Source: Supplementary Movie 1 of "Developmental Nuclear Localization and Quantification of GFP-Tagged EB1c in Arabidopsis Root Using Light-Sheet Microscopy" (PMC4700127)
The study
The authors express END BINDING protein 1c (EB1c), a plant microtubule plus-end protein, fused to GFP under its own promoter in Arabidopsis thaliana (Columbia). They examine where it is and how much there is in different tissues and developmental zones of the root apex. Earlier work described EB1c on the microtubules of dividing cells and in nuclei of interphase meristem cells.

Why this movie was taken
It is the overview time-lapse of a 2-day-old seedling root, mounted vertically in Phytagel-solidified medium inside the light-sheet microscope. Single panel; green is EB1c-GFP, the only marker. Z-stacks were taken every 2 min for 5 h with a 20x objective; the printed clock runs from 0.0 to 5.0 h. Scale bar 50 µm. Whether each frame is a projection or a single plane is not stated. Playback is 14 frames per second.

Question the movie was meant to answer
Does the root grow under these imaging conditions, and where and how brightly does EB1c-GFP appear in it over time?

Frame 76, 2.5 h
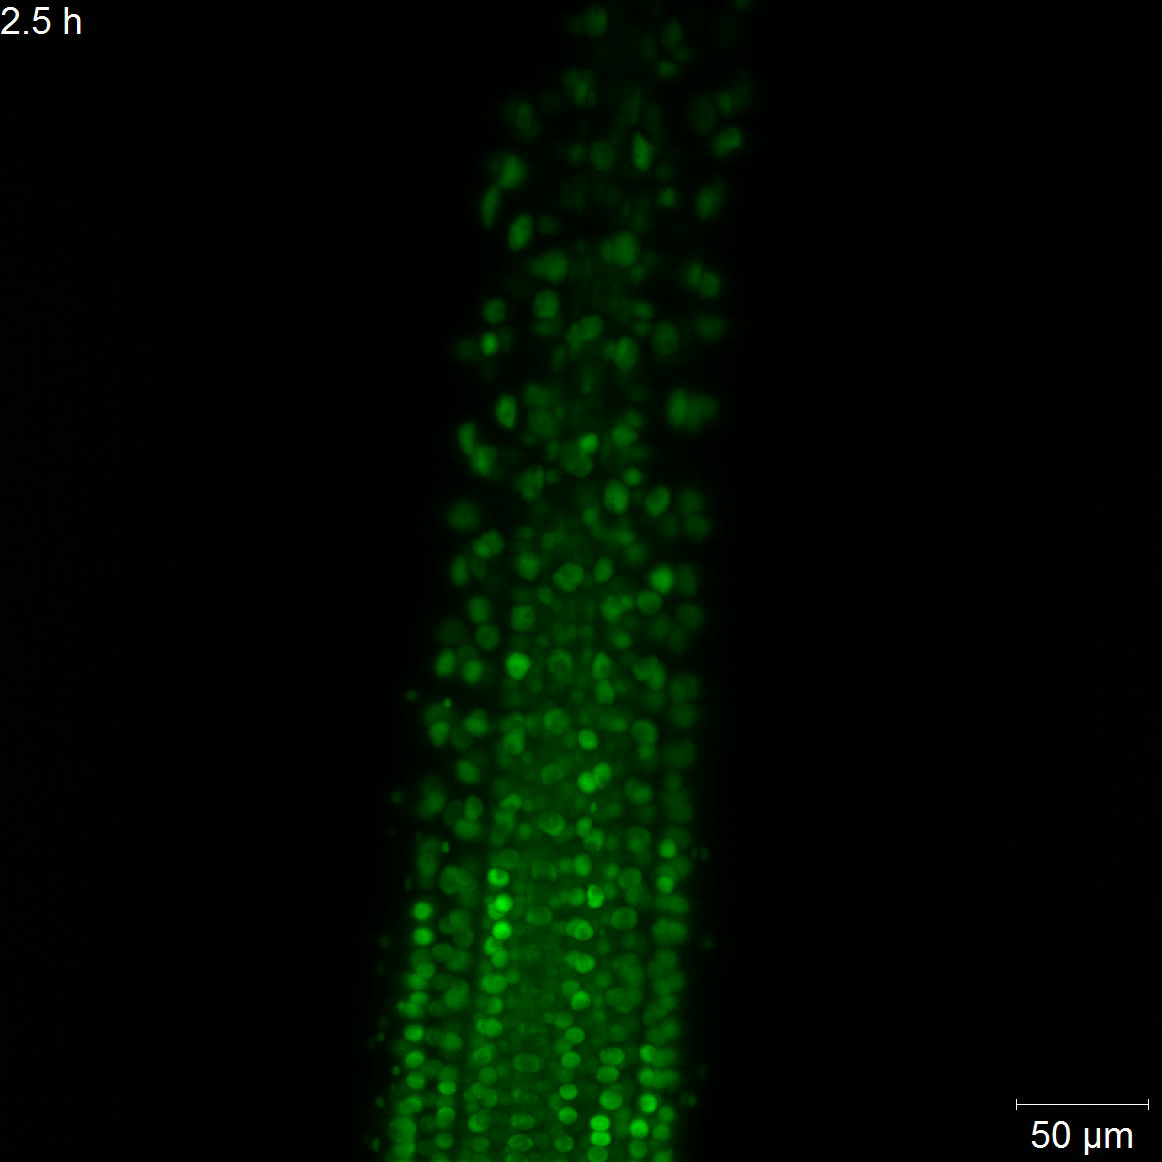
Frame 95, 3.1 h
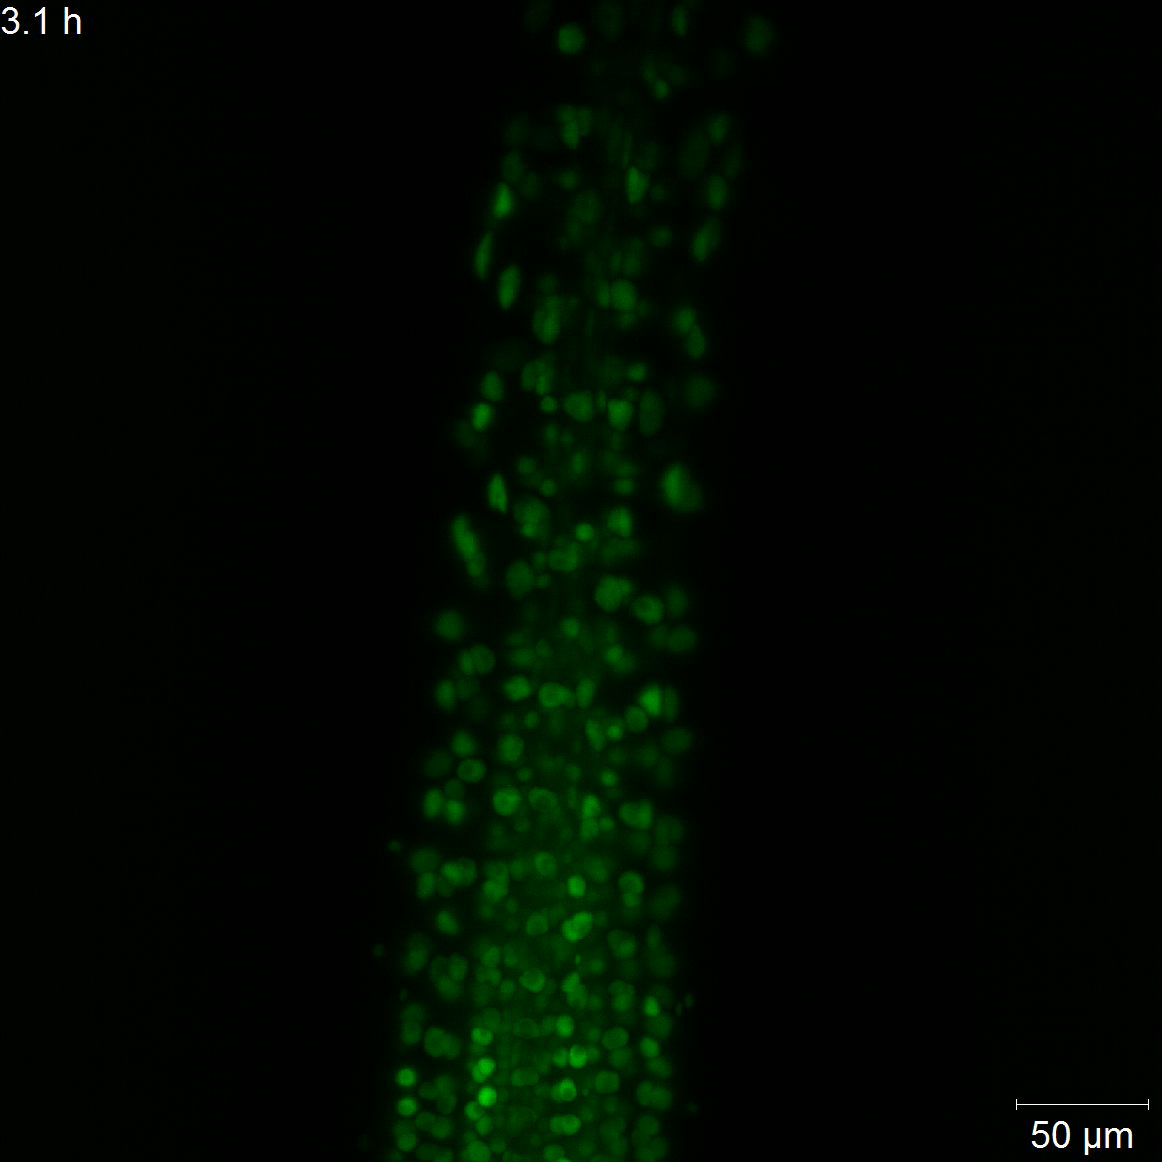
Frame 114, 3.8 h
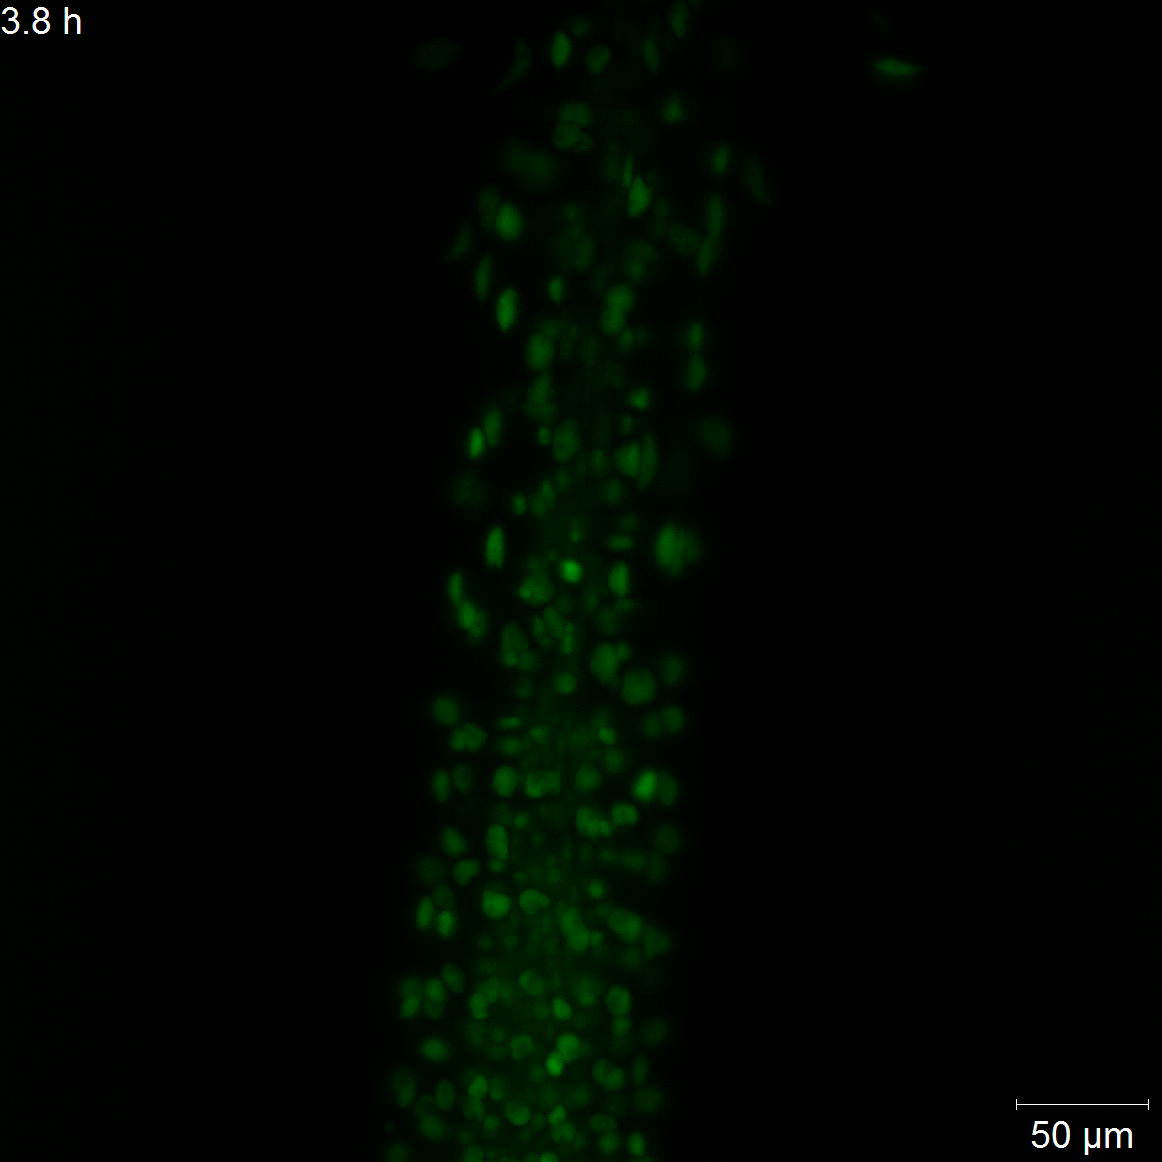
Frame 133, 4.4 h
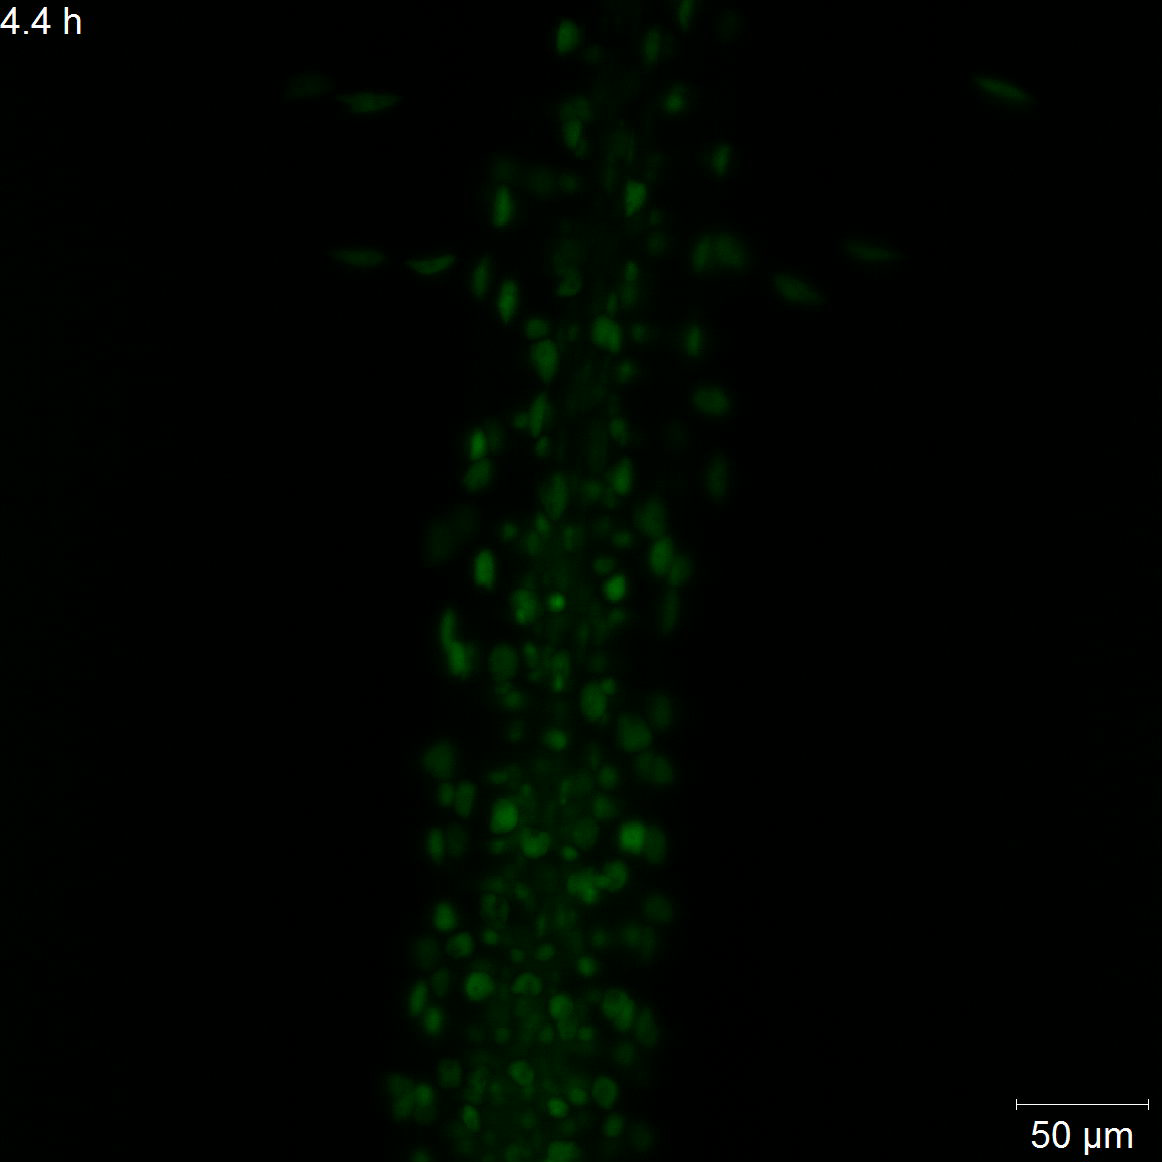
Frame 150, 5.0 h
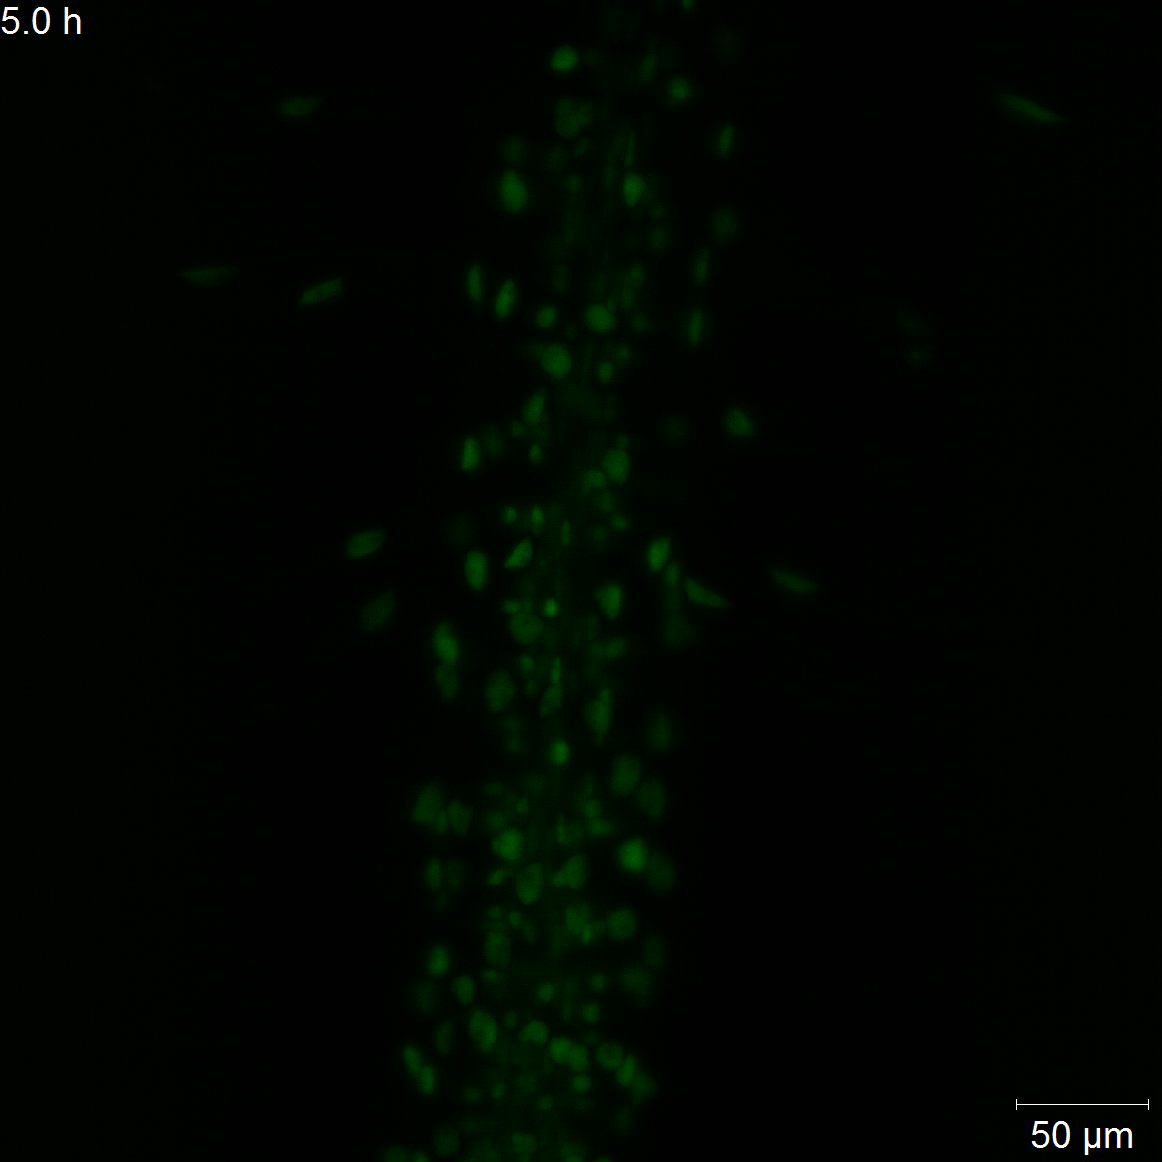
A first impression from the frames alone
A compact, round nucleus stands out brightly among dim, elongated neighbours, with a second one farther tipward in the same line. From about frame 103 to 111 one central nucleus becomes conspicuously brighter than its neighbours. It stays round and compact for over an hour, then looks smaller and less bright after about frame 128, with some fluctuation. A second small round nucleus lies on the same line, about 45-55 µm nearer the tip. Maturing epidermal nuclei instead become spindle-shaped. Two similar nuclei in one line suggest a file-specific fate. One guess is differentiating xylem condensing its nucleus before programmed death; another is a pericycle cell re-entering the cell cycle. A nucleus seen end-on in a hair facing the objective is the main alternative, but this one brightens well before flank hairs form at that level.

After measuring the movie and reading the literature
A small bright nucleus in an elongating root
One small round nucleus over the middle of one root seems to light up mainly because its surroundings dim; it neither divides nor disappears while filmed, and its cell type cannot be read from this flat, one-colour movie.

Late in this five-hour movie one small round nucleus over the root axis stands out against dimmer neighbours. The first reader took it to brighten at frames 103-111 and suggested a file-specific fate, xylem death or pericycle re-entry. What would decide the fate, namely depth, a tissue marker and the outcome, cannot be tested here, and there is one root and one such nucleus.

The nucleus is real, but its history differs. Tracked backwards, it enters the picture at frame 27 as one modest nucleus among many. It was about as bright at frames 69-84 as at 99-111, with a dip between and an abrupt recovery at frames 98-100. Its prominence grows largely because its surroundings fade: the local 90th percentile drops from 58 to 31 between frames 82 and 150. The recovery comes with a shift of a few micrometres relative to the tissue; rotation, sampling or a change of nucleus was not separately excluded. Later it shrinks and fades.

The most economical reading, at about 0.45, is an inner nucleus that stays small. Its area is 19-45 um2, while the paper's outer tissues average about 77-110 um2 in the elongation zone. In 11 of 11 sampled frames up to 128 its total signal is 0.53-1.06 of a large neighbour's, in less area. In 16 of 16 sampled frames it lies within 3.5 um of the stele haze centre, and stele nuclei are known to stay at 2C/4C (PMC1277020).

Several measurements go against it. The nucleus holds 1.4-4.6 times the signal of the median small nucleus, so size alone does not explain it; yet another small nucleus outshines it in 3 of 15 frames, so it is not unique either. Area and brightness are almost uncorrelated in this field. It drifts about 7 um sideways relative to tissue, much for a narrow stele cell. A small surface cell over the axis remains possible.

The suggested fates find little support. No division was seen, the nucleus is present at the end, and no older nucleus in the line was noticed with the same course, judged by eye. The second nucleus exists but does not brighten itself, and a shared file is not shown. An end-on hair is unlikely because flank hairs reach this level about 2.5 hours later.

Figure 1B appears to contain this nucleus, unmentioned. What remains open is the late shrinkage of one nucleus; the original z-stack with a vascular marker would decide.

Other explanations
(1) Vascular cell condensing its nucleus before death. For: axial position; shrinkage and faster-than-neighbour loss after about frame 110; nuclei disintegrate along protoxylem (PMC5665488). Against: already compact at frames 27-60; still present at frame 150; 0 older nuclei with the same bright-then-gone course noticed in the strip, which was 31 px wide and judged by eye. About 0.13. (2) Pericycle cell re-entering the cycle or founder cell. For: axial position, movement relative to tissue at frames 94-102. Against: no division seen; A and B move apart; founder nuclei migrate in pairs towards a shared wall (PMC8227676). About 0.04. (3) Hair nucleus end-on. Against: round and bright from about frame 66, about 2.5 h before flank hairs reach its level at frames 145-150. About 0.03. (4) Small surface cell over the axis (root cap remnant or small epidermal cell). For: depth unknown, sideways drift. Against: travels with the tissue (254 versus 264 px); sharpness gives no support either way (5th-62nd percentile). About 0.15. (5) Rotation, overlap or a switch of nucleus at frames 98-99. For: brightness and size step while position stalls. Not separately tested; would not explain persistence. About 0.10 as the main cause. Unassigned: 0.10.

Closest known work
Nearest: PMC4700127 (source, opened): same movie and marker; small nuclei EB1c-rich, enlarged ones dilute; stele not measured, this nucleus not followed. PMC1277020 (opened): stele and phloem companion-cell nuclei contain only 2C and 4C DNA, endodermis mostly 4C/8C; same expectation of small stele nuclei, but by flow cytometry with GFP-histone, no time-lapse. Left as new: only the history of one nucleus over about 4 h, with its late shrinkage. PMC5665488 (opened): nuclear disintegration along protoxylem; disappearance not seen here. PMC8227676 (opened): paired founder-nucleus migration before division; not seen here. PMC8942920 (opened, passages): nuclear size profiles by cell type, the passages read mainly on leaf. PMC7954861 (opened, passages): root nucleus tracking under auxin manipulation; nothing on this in the passages read.

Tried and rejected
Onset at frame 103: rejected by back-tracking to frame 27. Whole-field flicker: rejected for A versus tissue (r=0.05), though A and B share some (r=0.29). Saturation: rejected, the field maximum is at most 160 of 255 in sampled frames 103-150. Depth from sharpness: uninformative. Same fate in older nuclei of the line: none noticed in the strip, by eye only. A and B in one file: not established, their offsets from the axis change differently. Inverse area-brightness rule inside this field: not reproduced. Root midline from outer edges failed once hairs appeared (frames 144-150); the stele haze used instead is also less certain at frame 150.

